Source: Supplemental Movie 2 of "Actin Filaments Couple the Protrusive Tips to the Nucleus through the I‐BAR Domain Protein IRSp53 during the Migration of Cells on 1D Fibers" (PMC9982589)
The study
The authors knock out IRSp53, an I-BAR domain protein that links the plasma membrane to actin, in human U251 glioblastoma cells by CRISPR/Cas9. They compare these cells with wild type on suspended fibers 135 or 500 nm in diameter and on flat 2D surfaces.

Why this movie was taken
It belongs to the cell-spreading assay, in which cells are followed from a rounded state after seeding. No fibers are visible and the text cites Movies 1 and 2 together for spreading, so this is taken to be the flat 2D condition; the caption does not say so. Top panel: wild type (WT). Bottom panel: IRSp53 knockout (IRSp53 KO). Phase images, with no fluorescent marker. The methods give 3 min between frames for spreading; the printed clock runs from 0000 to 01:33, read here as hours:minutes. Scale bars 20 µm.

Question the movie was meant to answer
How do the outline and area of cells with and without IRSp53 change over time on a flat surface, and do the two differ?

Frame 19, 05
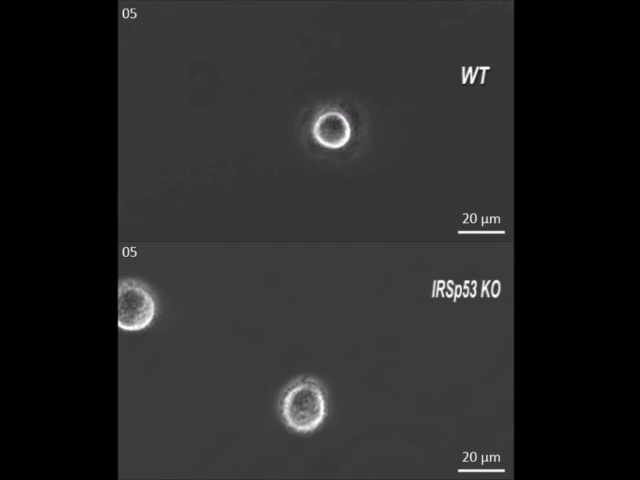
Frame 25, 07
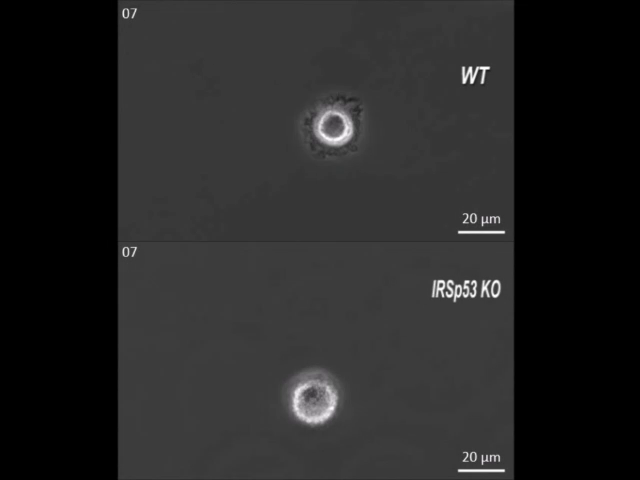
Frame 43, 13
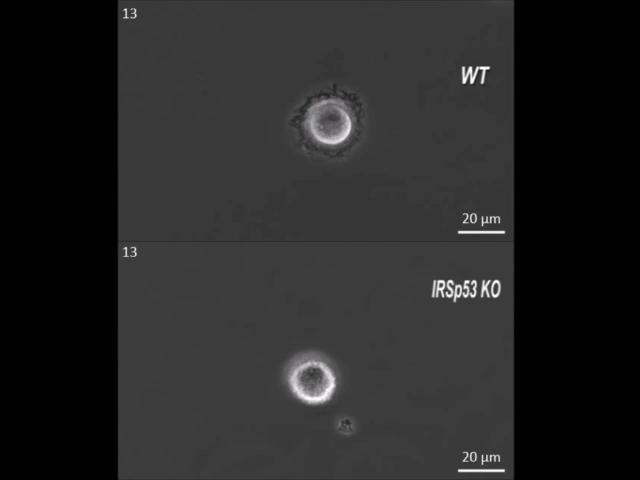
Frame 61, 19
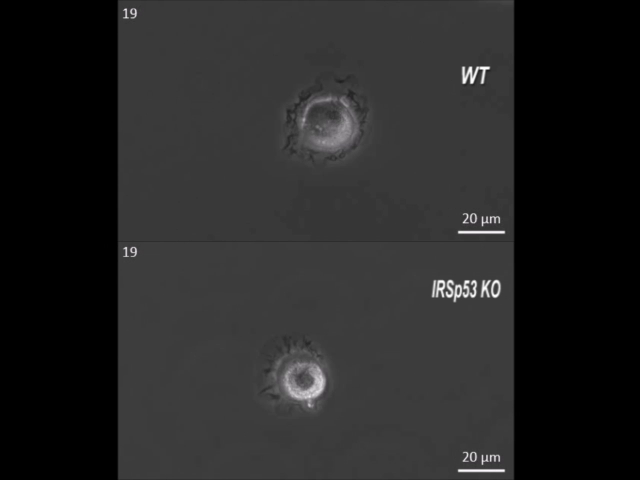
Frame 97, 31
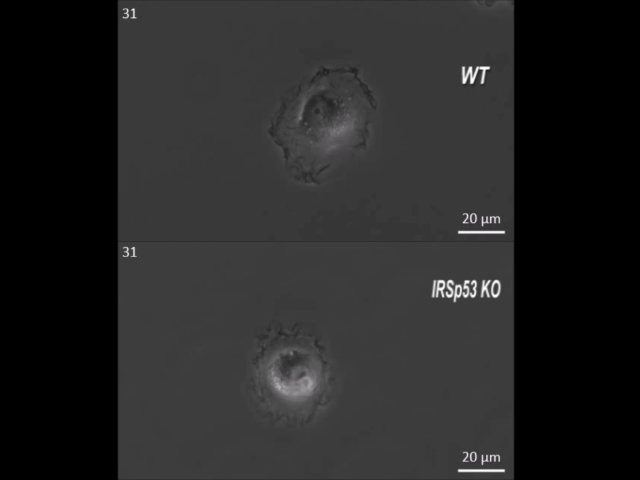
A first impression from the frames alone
The knockout's first skirt is made of separate radial spikes, where the wild type's is a crumpled continuous fringe. Seen: at 19-21 the knockout skirt consists of discrete dark radial strands with gaps between them, fanning from one side. The wild-type skirt at 07-13 is a short, ragged, nearly continuous rim. Established: IRSp53 is usually thought of as a promoter of filopodia, so a spikier start without it is unexpected. Inference: another filopodia builder may act alone, or the lamellipodial web between bundles may be poorly filled without IRSp53-WAVE coupling. Fast advance could also simply unfold surface membrane into radial folds.

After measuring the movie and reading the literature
Knockout cell's first skirt briefly shows radial streaks
One cell lacking IRSp53 starts to flatten with dark streaks pointing outward for about four to six minutes, before its edge becomes as crumpled as that of the one normal cell, whose matching first minutes are blurred, so the streaks cannot be credited to the missing protein.

The claim kept: 1 of 1 spreading knockout cell shows a transient radial pattern, in three real images; 0 of 13 clear images of the 1 wild-type cell do. The test that would tie this to IRSp53, matched in-focus first minutes in many cells, cannot be run here.

When a rounded cell lands, its first skirt may be spikes, a sheet, or a sheet with ribs. The file has one true image per six frames. At frame 61 dark radial strands fan from the knockout's upper left; at 67 shorter ones ring it; by 73-79 the edge is a crumpled rim. The radial share of dark ridges, in a score giving 0.85 for synthetic spikes and 0.00 for a ring, is 0.51, 0.38 and 0.35 at 55, 61 and 67, and 0.23 at 79. Wild type from frame 25 on stays at 0.15-0.28. Against this, intervals overlap, and an earlier, cruder score found no radial bias.

Two parts of the description are not established. The strands seem to lie in a faint sheet, but that sheet is no darker than compression blocks. Dark marks are about as closely spaced along both edges, but that count includes crumples and missed some knockout strands. So neither true gaps nor more spikes are shown.

The comparison is also unmatched. The knockout drifts without a skirt until frame 49 and starts at 55-61. Wild type already has a skirt at 13-19, but blurred; its clear frames are later in its own spreading. At a later stage the knockout looks like wild type.

The simplest account is stage. Normal fibroblasts make filopodia within 5 min of attachment, then lamellipodia, and single cells vary widely. Fast advance alone does not suffice: wild-type sectors advancing as fast have a radial share of 0.20, against 0.42 in the young knockout skirt, but they are older, so age and genotype are not separated. Spikes without IRSp53 are no surprise: one spread knockout cell and one rescued cell on glass both show small edge spikes.

The paper shows flat cells only at 0, 30 and 100 min and finds flat circularity and area not significantly different, n=20. No other movie opened shows flat spreading.

Seen: a brief radial pattern in one cell. Untested: what the strands are, why they form, and whether wild type has them. Most likely ordinary early spreading; an IRSp53 effect can be neither excluded nor claimed.

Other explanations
1. Effect of losing IRSp53: lamellipodial web poorly filled, or other filopodia builders such as IRTKS acting alone (about 12%). For: KO 55-67 is more radial than every clear WT image. Against: 1 cell against 1, intervals overlap, matched WT stage blurred, WT-like within about 6 min; in HL60 cells WAVE localises to lamellipodia without IRSp53. Untested: any molecule.
2. Fast advance unfolds the surface into radial folds (about 13%). For: KO 55-67 sectors advancing 4 px or more per step are most radial (0.42, n=17 sectors of one cell; 0.30, n=12, under 1 px). Against: that trend is not significant (rho 0.23, p=0.16); WT sectors as fast are not radial (0.20, n=89; rho -0.06), nor later KO ones (0.23, n=34); WT's fast sheets at 55 and 61 have smooth curled edges. Limit: those WT sectors are older, and sectors are not independent.
3. Focus or display artefact (about 15%): a focus difference creates the contrast between the two cells. For: WT 13-19 is blurred; compression blocks are as dark as the faint sheet. Against, for the strands themselves: they are well darker than blocks (10th percentile -8.5 to -11.6 levels at r 37-48, 230-290 deg) and change between real images.

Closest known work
Nearest: PMC2639383 (opened by passages): wild-type MEFs on fibronectin form filopodia within 5 min, then lamellipodia; it also cites fibroblasts and platelets making filopodia without detectable lamellipodia. Same: spikes first, sheet after. Differs: cell type, IRSp53 present. Left as new: only that one IRSp53-null U251 cell shows it, with no matched control.
PMC6310885 (opened by passages): isotropic (40%) and anisotropic (60%) starts in one population, large cell-to-cell variety. Differs: smooth lamellae, no IRSp53.
PMC8185649 (opened by passages): IRSp53-null HL60 cells keep WAVE at lamellipodia. Differs: neutrophil-like cells, not spreading.
PMC8106957 (opened by passages): HeLa spreading by filopodia and lamellipodia. No IRSp53 loss.
PMC5220365 (opened by passages): IRSp53/IRTKS redundancy in embryos; no spreading data in the passages.
PMC9579038 (not opened; abstract start): FMNL2 with IRTKS builds filopodia.
My searches found no paper on radial streaks in early spreading of IRSp53-null cells.

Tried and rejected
A first orientation score with a global dark threshold found no KO radial bias (-0.21 at frame 64); it missed strands on the bright halo and was replaced by a local-contrast score with synthetic controls. The result depends on that choice. Masking debris changed little at KO 55 (index +0.23 to +0.27) but turned frame 49 from +0.07 to -0.90, so the apparent radial signal at 49 was debris. Matching by local advance did not reproduce streaks in WT. The spacing count missed visible strands at KO 67, and the faint-sheet count also fires on compression blocks. The scale bar could not be read.

